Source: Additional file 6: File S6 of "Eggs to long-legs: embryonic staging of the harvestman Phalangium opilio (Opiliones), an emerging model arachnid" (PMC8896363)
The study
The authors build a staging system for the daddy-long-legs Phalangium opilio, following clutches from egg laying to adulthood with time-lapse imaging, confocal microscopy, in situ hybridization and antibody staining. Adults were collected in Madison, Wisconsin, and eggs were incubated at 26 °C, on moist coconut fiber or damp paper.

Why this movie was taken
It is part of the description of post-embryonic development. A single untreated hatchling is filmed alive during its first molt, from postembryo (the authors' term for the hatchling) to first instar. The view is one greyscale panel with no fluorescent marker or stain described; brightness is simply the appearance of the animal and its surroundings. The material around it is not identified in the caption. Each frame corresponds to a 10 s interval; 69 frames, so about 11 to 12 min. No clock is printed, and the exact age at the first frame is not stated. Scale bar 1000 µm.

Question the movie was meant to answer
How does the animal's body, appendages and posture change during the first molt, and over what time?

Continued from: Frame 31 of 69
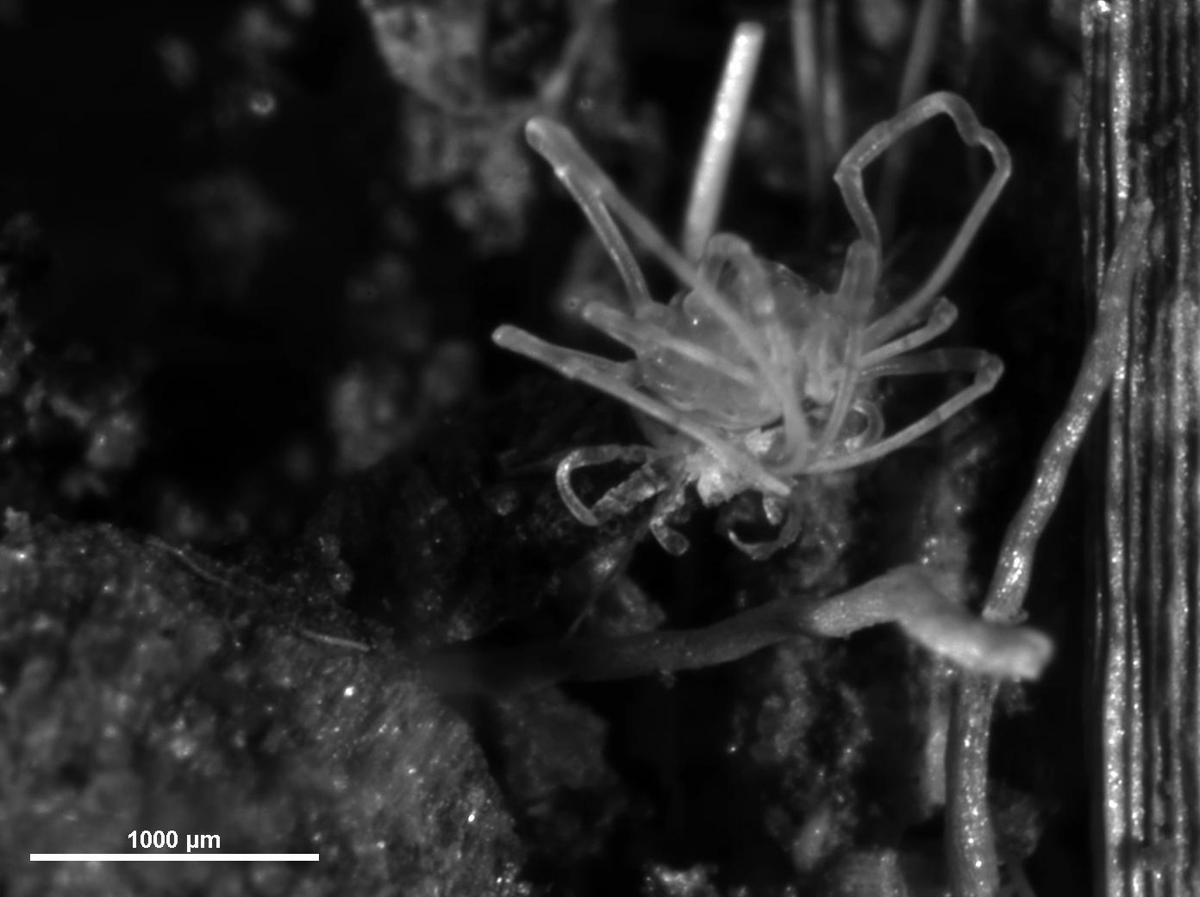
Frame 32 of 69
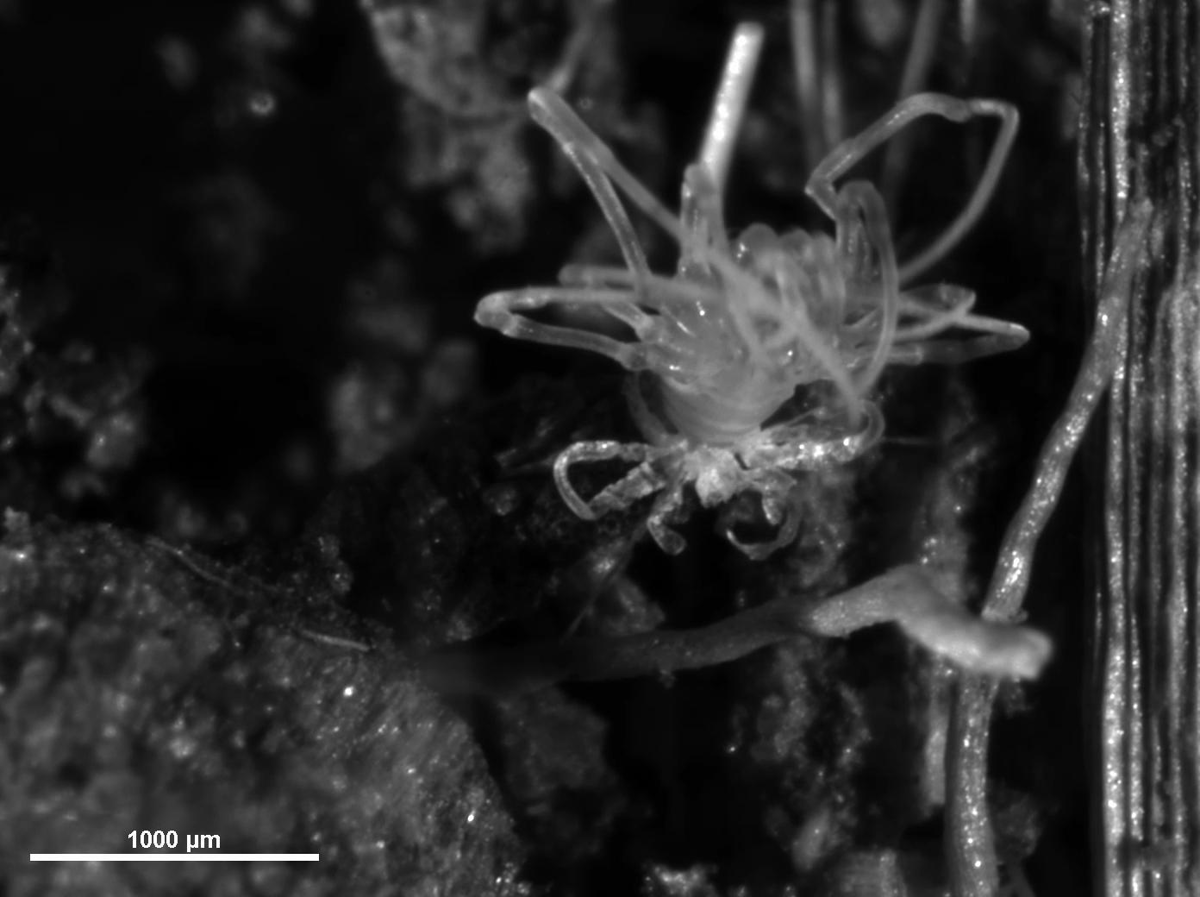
The hatchling has now pulled both lower legs clear of the old skin, so its visible contact is down to at least two other legs and the rear of its trunk. Within 10 s it pitches again. The leg that crossed in front of the exuvia swings up to point sideways, its slender end folded back over the body, which supports my reading that its tip was free. Its probable partner also lifts away from the exuvia, though its own end is hidden.

At least two other legs still converge beside the opisthosoma, meeting near the curled end of a crumpled sheath that the departing legs have uncovered. Their tips may be gripped there, or only touching it. The cross-banded opisthosoma tapers down onto the exuvia, so the gap seen at frame 31 did not mean the trunk had let go; the rear end may serve as a prop.

Alternating pitches with stepwise leg release fit muscles levering against a fixed exuvia, probably with hemolymph pressure stiffening the legs.

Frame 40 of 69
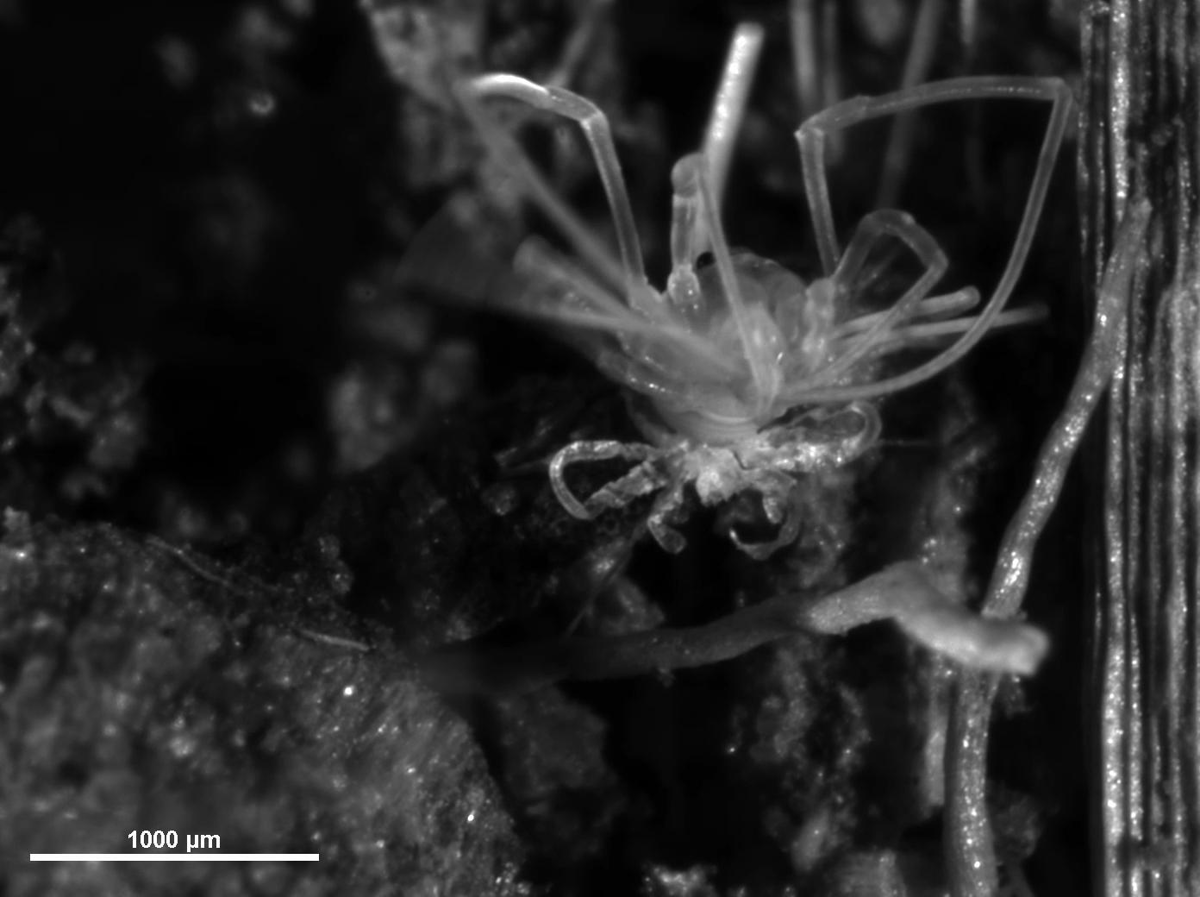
The hatchling is now straightening its longest legs by spreading them against their gathered ends. After another pitch, the bowed leg on one side widens over about 30 s, then within 10 s snaps to a sharp, probably articular, outer bend. That bend persists while the stretch beyond it alternately bows and straightens, ending in a gentle bow. A hairpin on the other side opens more gradually into a similar strut. Repeated bowing suggests elastic strain in still-pliable cuticle, with hemolymph pressure or muscle tension probably working to extend it.

Slender far ends from both sides now meet in one bundle against the underside, just above the exuvia. Legs that left the old skin are thus still tethered or gathered by their ends. The exuvia may grip hidden tips, or the mouthparts may hold them; harvestmen are reported to pull legs free this way, but no grip is resolved here. The exuvia stays fixed, with the rear trunk still against it, so shedding is probably incomplete.

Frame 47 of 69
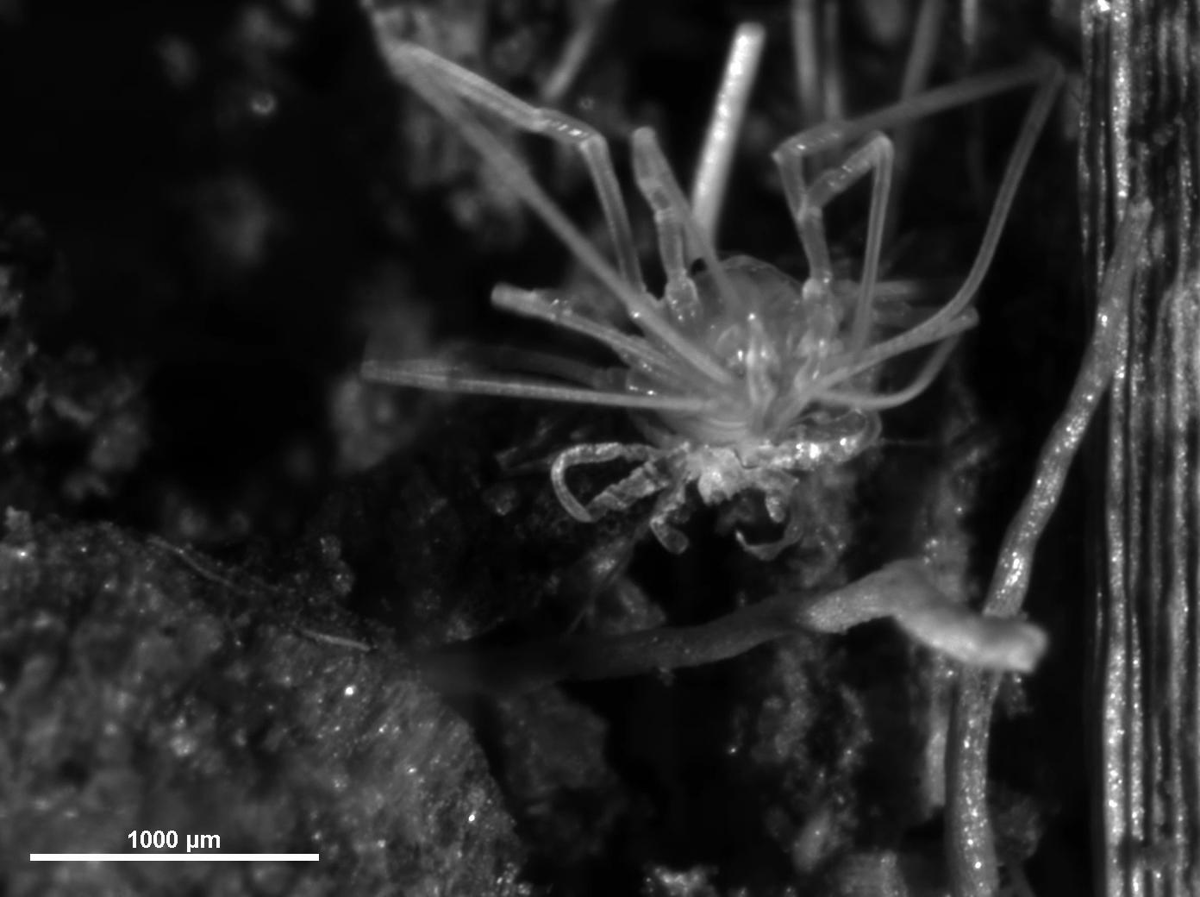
The hatchling keeps rocking, probably paying its legs out past the point where their far ends gather. The body pitches at about 20 s and again at about 60 s, each time settling back within 10 s. Meanwhile one of the longest legs extends steadily: its outermost bend moves outward by roughly 0.3 mm, and the stretches on both sides of it lengthen. Some of this could be tilting, but growth on both sides fits leg being drawn from a sheath or through the mouthparts.

Paired bright structures, perhaps chelicerae or other mouthparts, now show beside the converging ends. This modestly favours grasping by the mouthparts, though no grip is resolved.

A shorter leg on the other side alternates between an open loop and a sharp hairpin, sharpening at about 10, 40 and 70 s. The loops come both during and between body pitches, so the leg is probably being loaded and released partly on its own. Straightening therefore need not mean hardening; the cuticle is probably still pliable, with bending set by load and hemolymph pressure. The rear trunk still rests against the fixed exuvia.

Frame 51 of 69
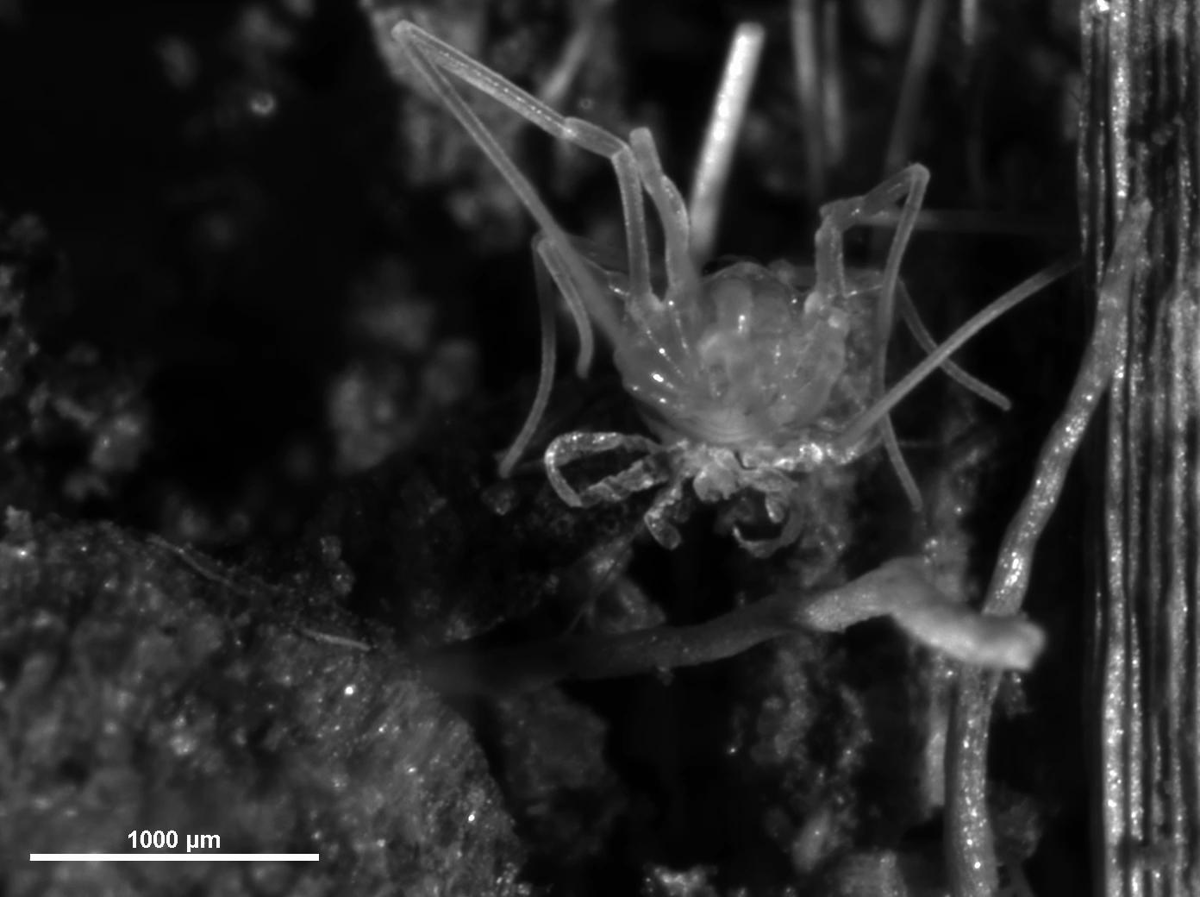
The hatchling now lets go of its gathered legs, shorter ones first and the longest last, so most of its limbs are probably clear of the old skin. Within 10 s two shorter legs on one side drop from the midline and hang with visible ends. Legs on the other side follow over the next 10 to 20 s. By 30 s the long legs have also left the bundle, exposing the pale underside.

The exuvia's main mass barely moves, and the shared hold breaks up at the paired bright structures above it. This strengthens the case that the mouthparts held the legs, though clinging tips remain possible.

The freed distal stretches hang in gentle curves, so their cuticle is probably still pliable. One long leg still meets a shed sheath whose curled end is no longer visible by frame 51; its tip may be caught there and pulling the sheath straight, or simply crossing it. The rear trunk still touches the exuvia.

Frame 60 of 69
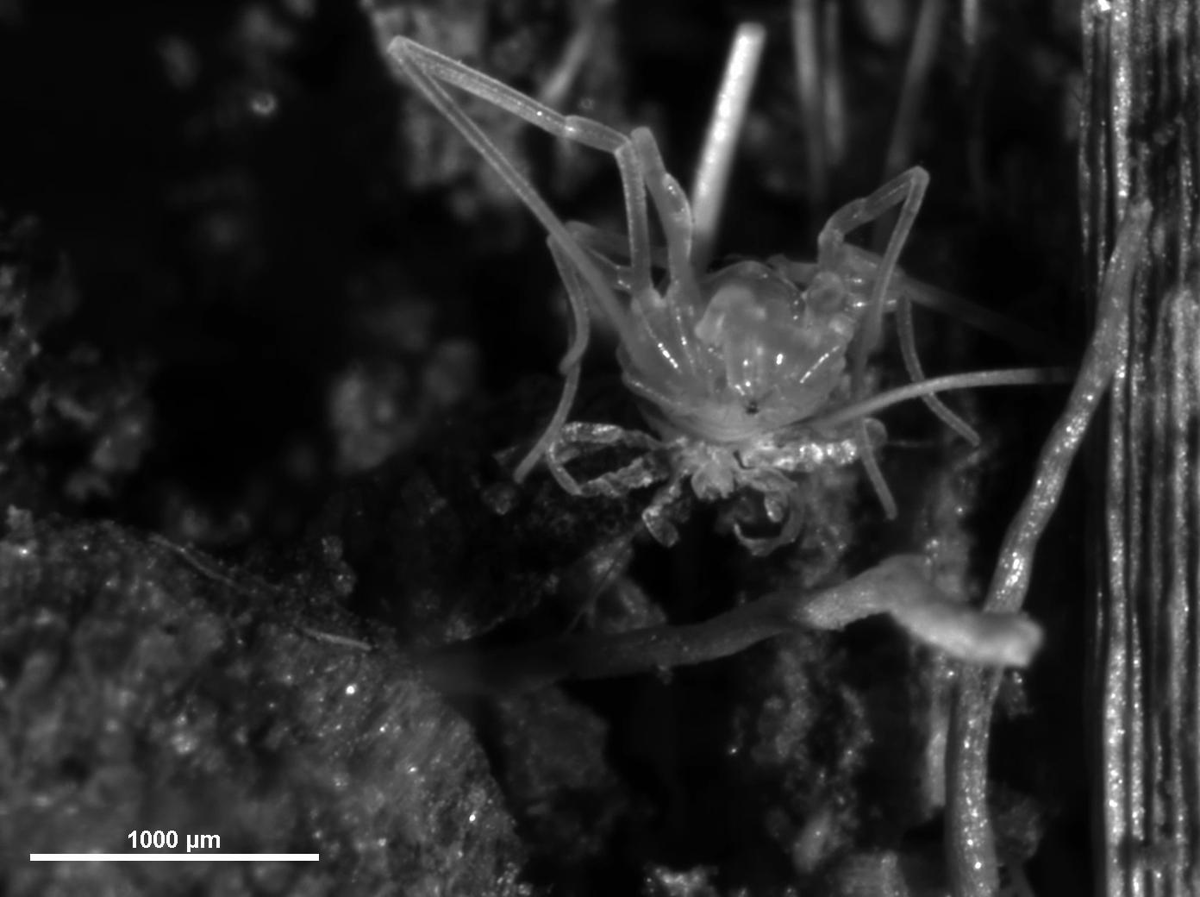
The hatchling has probably finished the forceful part of ecdysis. Over about 90 s it makes no more whole-body heaves, and the trunk and longest hairpin leg barely shift, so body and limb support now persist without the earlier rocking. A quieter phase of adjusting and stiffening the new cuticle may have begun, though hardening itself is not visible.

The remaining movement is slow and local. The long leg beside the shed sheath swings gradually rearward and bows into a gentle curve, while a deeper leg on the same side also sinks. Gradual relaxation, weight on pliable cuticle or slow muscle movement could explain this. Rounded lobes near the mouth, probably chelicerae or pedipalps, creep headward by about 0.1 mm, so the mouthparts are being repositioned too. As the long leg shifts off the sheath, the sheath's curled end reappears by frame 54, which weakens my idea that a caught tip still held it straight; the leg may simply have crossed it.

A small dark midline spot lies ahead of the ventral cross-bands, below these lobes. That is too far forward for the anus to be likely; it may be a dark mouthpart tip or a ventral opening. The trunk still touches the exuvia at the rear, so final separation is not shown.

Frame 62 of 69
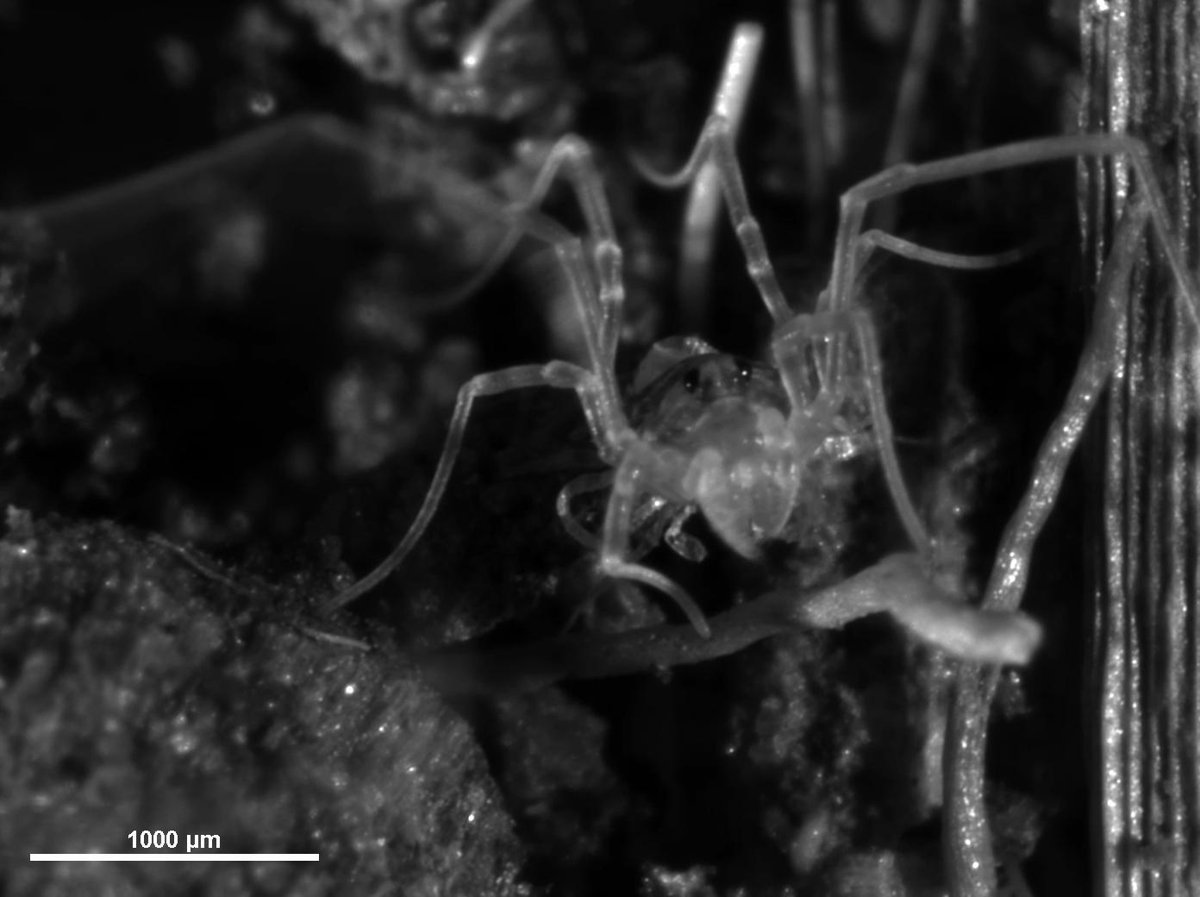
The hatchling ends its pause with one fast righting movement, swinging from its reared posture into a stance on spread legs. It holds still for the first 10 s. Within the next 10 s the body pitches forward, the eyes return to view, and pale paired lobes, probably chelicerae, hang toward us. My suggestion at frame 60 that the forceful phase was over was premature; the pause was probably rest or early stiffening.

The legs fan out on both sides, with the longest pair, probably legs II, reaching far sideways. Several tips come down near surrounding material, so they may now bear weight, and such coordinated spreading suggests muscles and hemolymph pressure can already control the limbs. The curved far ends need not mean soft cuticle, since harvestman tarsi are many-jointed and flexible.

The body now lies over the exuvia and hides their former contact. The visible shed sheaths shift by roughly 0.1 mm during the swing, so the skin was pushed or tugged by the body, and whether it has let go cannot be judged.

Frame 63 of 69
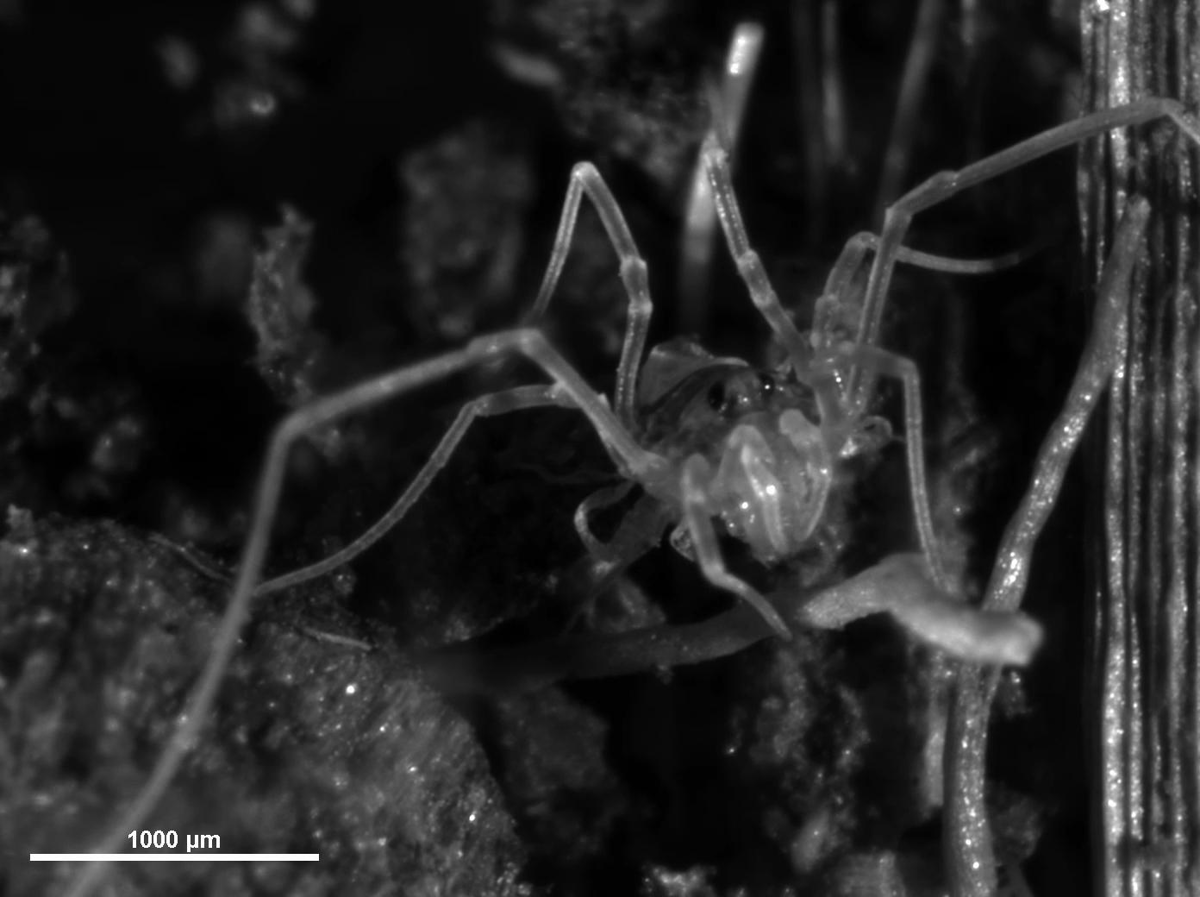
The hatchling now swings one of its longest legs, probably a leg II, from a backward reach to a forward one within 10 s, passing in front of its neighbours and beyond the view. Such a wide, unhindered sweep means this leg is almost certainly free of the old skin, and suggests that muscles and hemolymph pressure can already move it as a working limb.

Its visible part traces just over 3 mm, about twice the reach of a long leg in frame 1. Some of that difference is viewing angle, but it fits a new leg that was folded inside the old sheath and has now opened out.

The body shifts sideways by roughly 0.1 mm while other legs re-space, so the animal is adjusting its stance. Loose material behind it also shifts while nearer material stays put, perhaps because legs push on it. The paired lobes now separate into two elongated, downward-hanging appendages, strengthening their identification as chelicerae.

